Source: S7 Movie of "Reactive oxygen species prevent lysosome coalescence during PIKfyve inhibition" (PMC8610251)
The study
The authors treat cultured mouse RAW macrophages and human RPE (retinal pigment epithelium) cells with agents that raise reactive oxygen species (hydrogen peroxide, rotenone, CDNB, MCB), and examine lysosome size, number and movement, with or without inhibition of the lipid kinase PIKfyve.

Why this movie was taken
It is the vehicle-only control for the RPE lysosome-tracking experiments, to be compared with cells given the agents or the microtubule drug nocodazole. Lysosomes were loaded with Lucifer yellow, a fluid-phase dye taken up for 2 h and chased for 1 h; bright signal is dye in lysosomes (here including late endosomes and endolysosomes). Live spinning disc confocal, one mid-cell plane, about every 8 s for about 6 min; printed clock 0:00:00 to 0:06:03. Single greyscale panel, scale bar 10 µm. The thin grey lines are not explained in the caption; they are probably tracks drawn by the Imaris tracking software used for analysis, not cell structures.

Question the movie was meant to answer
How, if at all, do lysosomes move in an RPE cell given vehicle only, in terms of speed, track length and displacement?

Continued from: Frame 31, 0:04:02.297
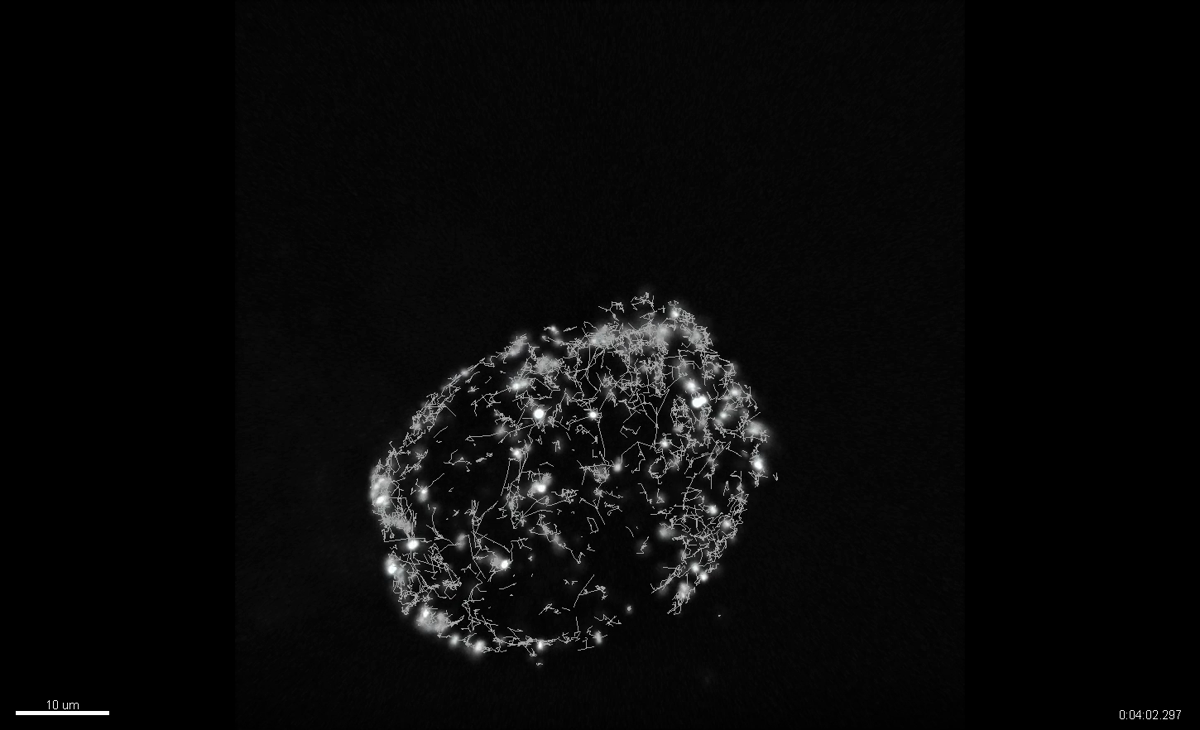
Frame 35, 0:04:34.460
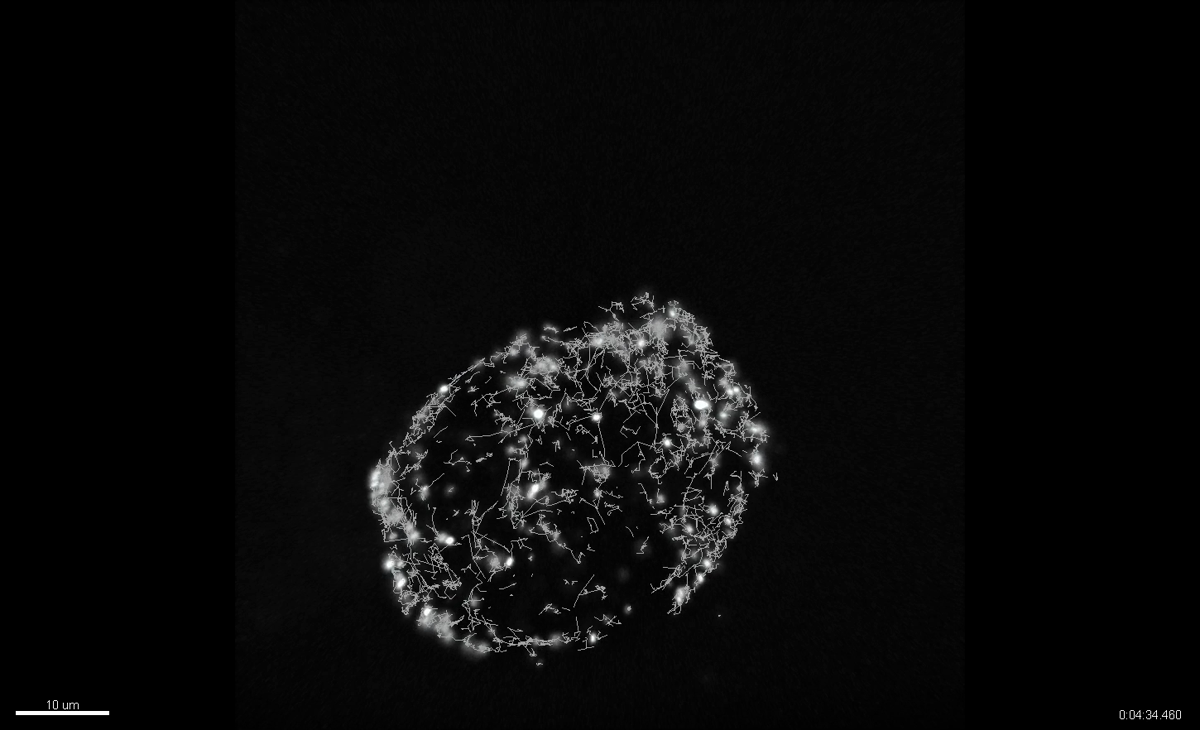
Most lysosomes in this cell stay within about a micrometre of where they were, and no new long inward run is seen. The lysosome that had run inward from the left margin pauses for about 8 s, then reverses and drifts back toward the edge by nearly 1.5 µm in 24 s. It stays hazy at first and turns bright only in the last 8 s, so it has come into sharper focus rather than newly arrived. Reversal at about 0.06 µm/s suits weak opposing motor pulls or constrained motion. Another on the upper left margin brightens as abruptly over a signal that was already there, which again favours focus.

A right-interior lysosome shows a short run: it moves just over 1 µm in 8 s (about 0.15 µm/s), stops, then fades. The bright spot on the curved signal shifts less than 1 µm and ends elongated; tubulation, docking and overlap all fit. The two bright lysosomes nearer the upper margin stay parked, so tethering still fits and whole-cell drift does not.

Several lower-margin lysosomes dim within about a micrometre of where they were, most simply by leaving focus. The upper-right pair stays joined and elongated, without proof of fusion.

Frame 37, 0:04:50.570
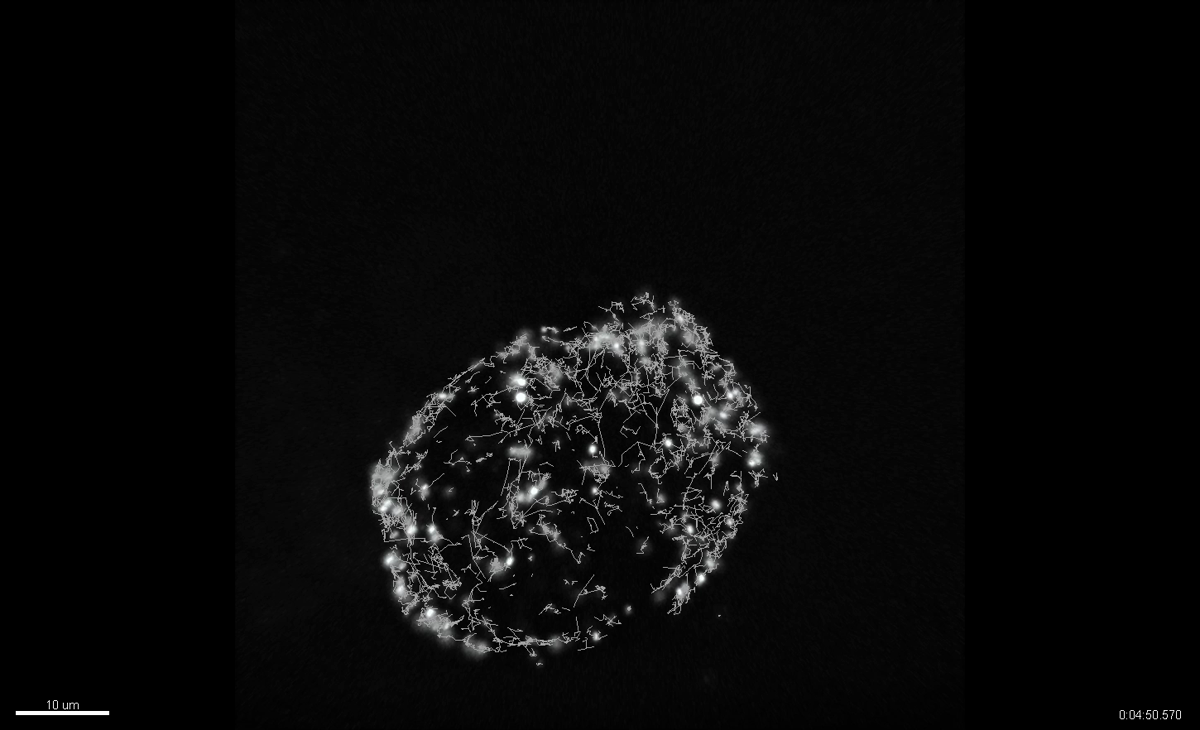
Two lysosomes I had described as parked near the upper margin now start moving, in different directions, so their stillness was a long pause rather than permanent tethering. One covers just under 1 µm, then almost 2 µm in the next 8 s (about 0.2 µm/s), heading outward. The other first shifts about half a micrometre, then travels roughly 3.5 µm inward in 8 s (about 0.45 µm/s). Opposite directions rule out whole-cell drift and suit separate motor engagement, probably kinesin for the first and dynein for the second.

A further lysosome sharpens ahead of the outward one, and their gap narrows from about 3 to 1.7 µm without contact. The lysosome inside the left margin goes on toward the edge, covering about 2 µm, mostly in the last 8 s, so its earlier inward run has been largely undone: path length again exceeds displacement.

The upper-right pair comes apart as one signal. Its smaller lobe fades over 16 s, leaving a compact spot about a third smaller in area, while a haze appears nearly 2 µm from where the lobe lay. A partner moving off or dropping out of focus fits better than fusion, which should have kept both loads of dye together.

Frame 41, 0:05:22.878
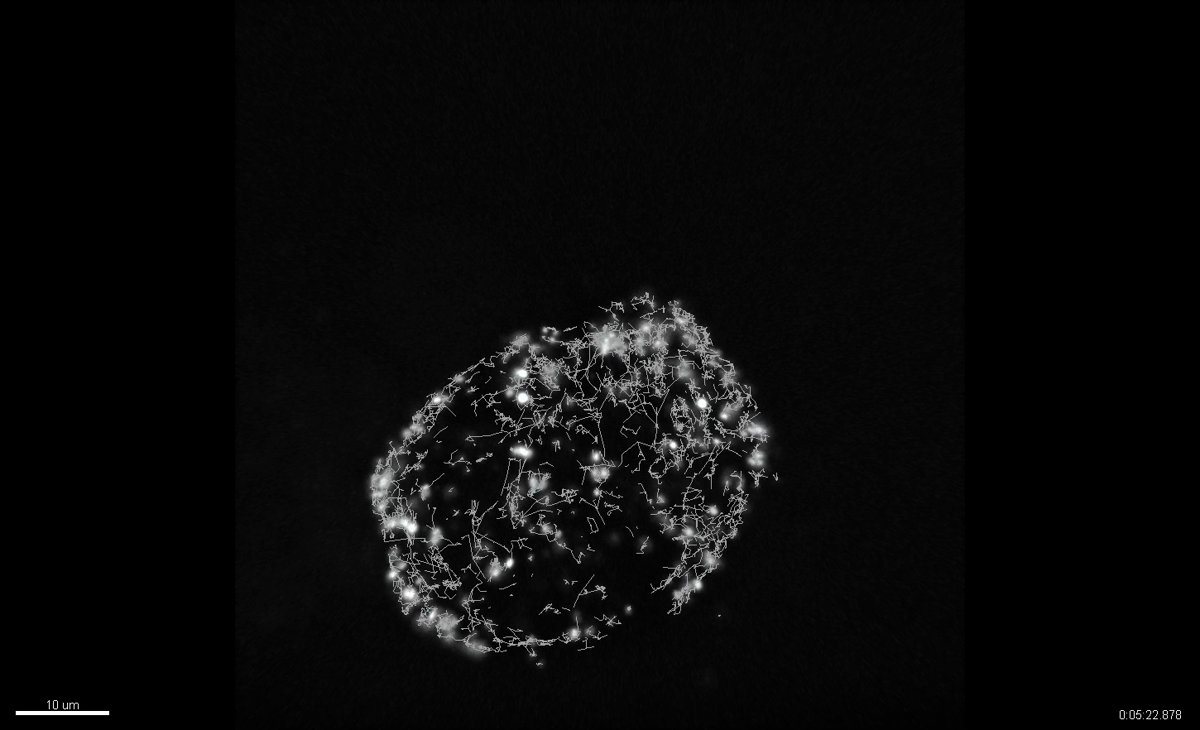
Most lysosomes in this cell move slowly and over short distances here, and approaches made earlier do not always lead to fusion. The outward traveller near the upper margin now stays put, while the lysosome ahead of it creeps further outward, so their gap reopens from about 1.7 to 2.6 µm over 32 s. At about 0.03 µm/s net, that creep suits constrained motion or brief motor pulls better than a sustained run. The inward traveller goes only about 0.8 µm further in 8 s, then stalls beside hazy neighbours, perhaps tethered.

The remaining member of the former upper-right pair stays round, compact and no larger than before. A bright lysosome shows about 4 µm from it within 8 s and is gone after another 8 s; it may be the departed partner, though entry into focus would look the same. At the crowded upper margin, two lysosomes about 1.2 µm apart become one elongated signal, as in docking or overlap.

Inside the left margin, a bright curved signal appears in the last 8 s. It could be a tubule, aligned neighbours or a lysosome moving during exposure. In the interior, the curved signal loses its bright spot while an elongated lysosome nearby sharpens in place, consistent with opposite focus changes.

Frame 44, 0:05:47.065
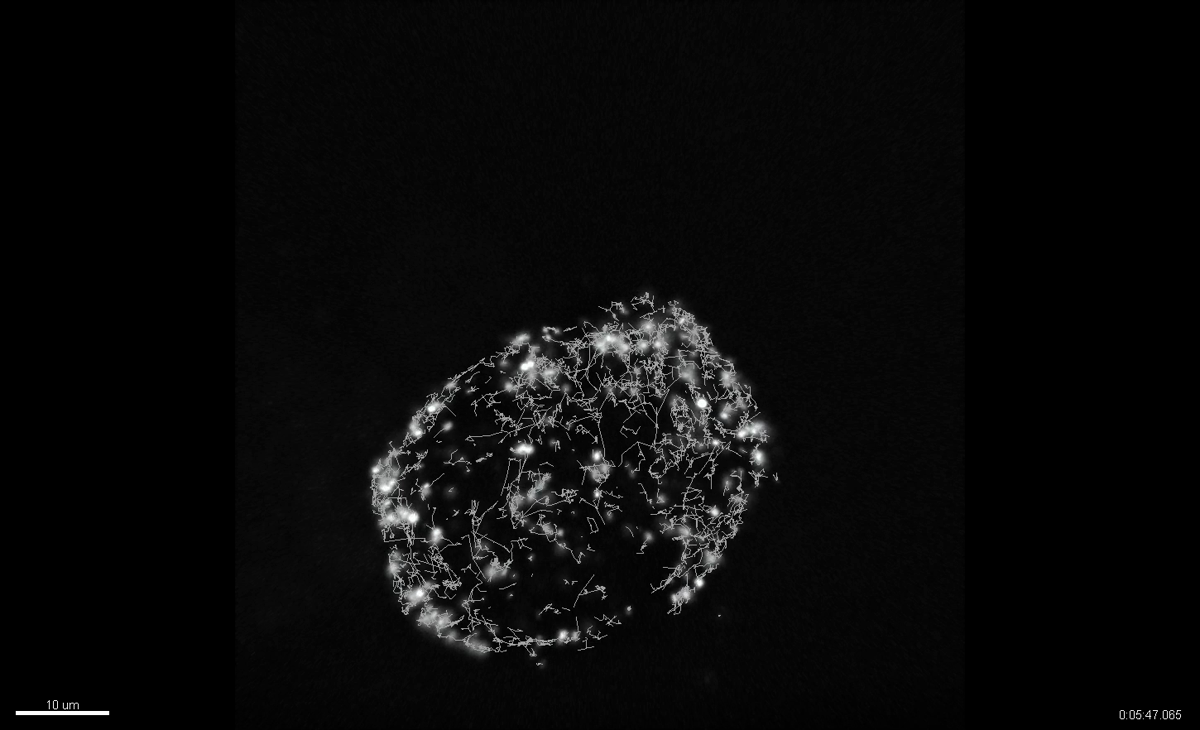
Two lysosomes near the upper margin come together again after their gap had reopened, so approach and separation alternate in this untreated cell. Both move outward, but the inner one goes faster, covering about 1 µm and then a little over 1 µm in successive 8 s steps (about 0.15 µm/s), while the outer one soon stops. The inner one dims on the way, and the interval ends with one elongated signal. Docking is plausible, but it may have partly left focus, and fusion is not shown.

Inside the left margin, the curved signal resolves within 8 s into two spots about 2 µm apart, which persist with haze between them. That weakens my suggestion of a single moving lysosome and favours aligned neighbours, though a tubule that divided remains possible.

Elsewhere, a lower-left lysosome creeps inward by about 1 µm in 24 s, suggesting constrained motion or weak motor pulls, and the elongated interior one stays parked. The sharp one beside its hazy partner disappears within 8 s, most simply by leaving focus.

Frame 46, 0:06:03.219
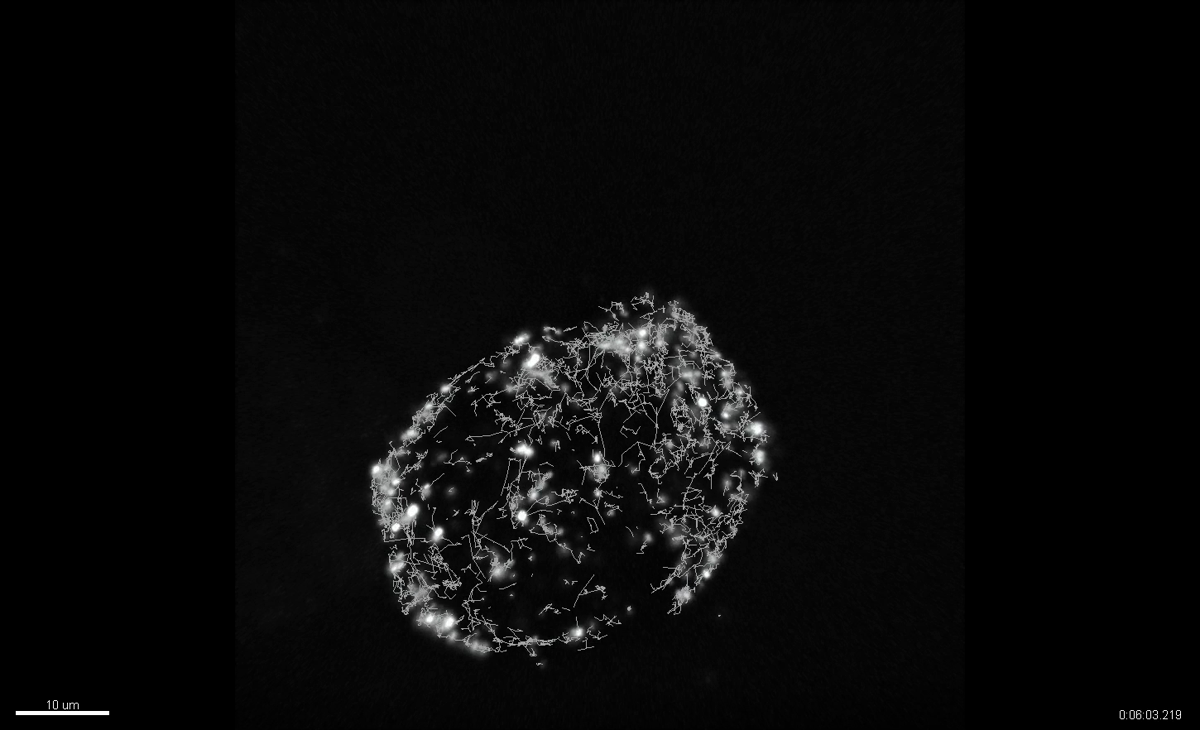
Lysosomes in this vehicle-treated cell end the movie as they began: separate, small and still mobile. One at the lower margin creeps along the edge by about 1.5 µm in 16 s (about 0.1 µm/s), while one inside the upper left margin covers about 2 µm in 8 s, then disappears. That pace suits a motor-driven run, but the loss fits leaving focus. The two left-marginal spots nearly touch, then lie more than 2 µm apart again, which favours separate neighbours over a divided tubule.

The upper-margin pair stays elongated and brightens, so its earlier dimming was probably focus, and docking remains unproven as fusion. An interior lysosome and two at the lower left sharpen within existing haze, again suggesting axial movement.

Over six minutes, this baseline is intermittent and reversing: mostly confined motion, with occasional runs of 0.2–0.5 µm/s. Path length therefore exceeds displacement. The nocodazole comparison is needed to show how much depends on microtubules.

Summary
Lysosomes in this vehicle-treated RPE cell hold Lucifer yellow delivered by endocytosis and move individually, mostly by local jostling broken by short runs. In other work, kinesins and dynein drive such runs along microtubules, with ARL8 able to link lysosomes to both [PMC9452499], while tethering and crowding cause pauses; none of these is visible here. Lysosomes crowd the margin and are sparser inside throughout, without obvious swelling.

A large lysosome runs about 5 µm along the margin in 40 s, ending at 0:49, and then stays within about 2 µm for the rest of the movie. Another covers a candidate 4 µm in 8 s by 1:13. A lysosome leaves an upper marginal cluster by 3:06. One inside the left margin runs inward about 3.5 µm by 4:02, then returns most of that way by 4:51. The parked large lysosome is joined by a smaller one by 3:30; the joint signal loses its smaller lobe by 4:51, so the pair probably parted or one left focus. Two long-parked lysosomes leave in different directions between 4:34 and 4:51, one outward and one inward. At 6:03 the population remains small, scattered and mobile. Many lysosomes dim or appear almost in place, most simply by crossing the focal plane.

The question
The movie answers partly. Lysosomes move intermittently: over about 24 s, roughly four-fifths of the bright ones that can be followed stay within a micrometre, while a few run at roughly 0.2–0.5 µm/s, averaged over 8 s. This mix is about the same throughout, with no clear slow or fast phase for the cell as a whole. The clearest evidence is the marginal run to 0:49, the runs at 2:41–3:06 and the opposite departures at 4:34–4:51. Reversals make path length exceed net displacement. The overlaid lines suggest mostly short, tangled paths, with some straight segments of several micrometres, but linking errors are possible. One plane and 8 s sampling shorten tracks and hide bursts. In the paper's movie of an RPE cell given 10 µM nocodazole, and in its hydrogen peroxide movie, steps above half a micrometre are rare (under 1% of followed 8 s steps, against roughly 12–16% here). That fits microtubule-dependent baseline movement and its loss under oxidant, but it is one cell each and those cells hold fewer visible lysosomes. Population averages need the tracking data.

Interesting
1. Lysosomes crowd the margin, and several travel along it (to 0:49, 3:06, 6:03). The nucleus may exclude them from the interior, or microtubules may run beneath the cell edge. The pattern is clear in this cell and plane; its cause is uncertain. Three-dimensional imaging with nuclear, membrane and tubulin markers would test this.

2. Two lysosomes about 6 µm apart parked for over a minute, one of them for about two, before leaving in different directions (4:34–4:51). Reversible tethers, perhaps to ER, and separate motor engagement could explain it. I am fairly confident of the departures, but not of tethering. Fast imaging with ER and microtubule markers, plus Arl8 or dynein inhibition, would test this.

3. The upper-right pair stayed joined for over a minute (3:22–4:42), then lost one lobe, shrinking by about a third as haze appeared beside it. Prolonged docking that ends without fusion is possible, but my confidence is moderate because overlap and defocus also fit. Loading lysosomes with two differently coloured dyes and imaging rapid z-stacks would show whether contents mix.

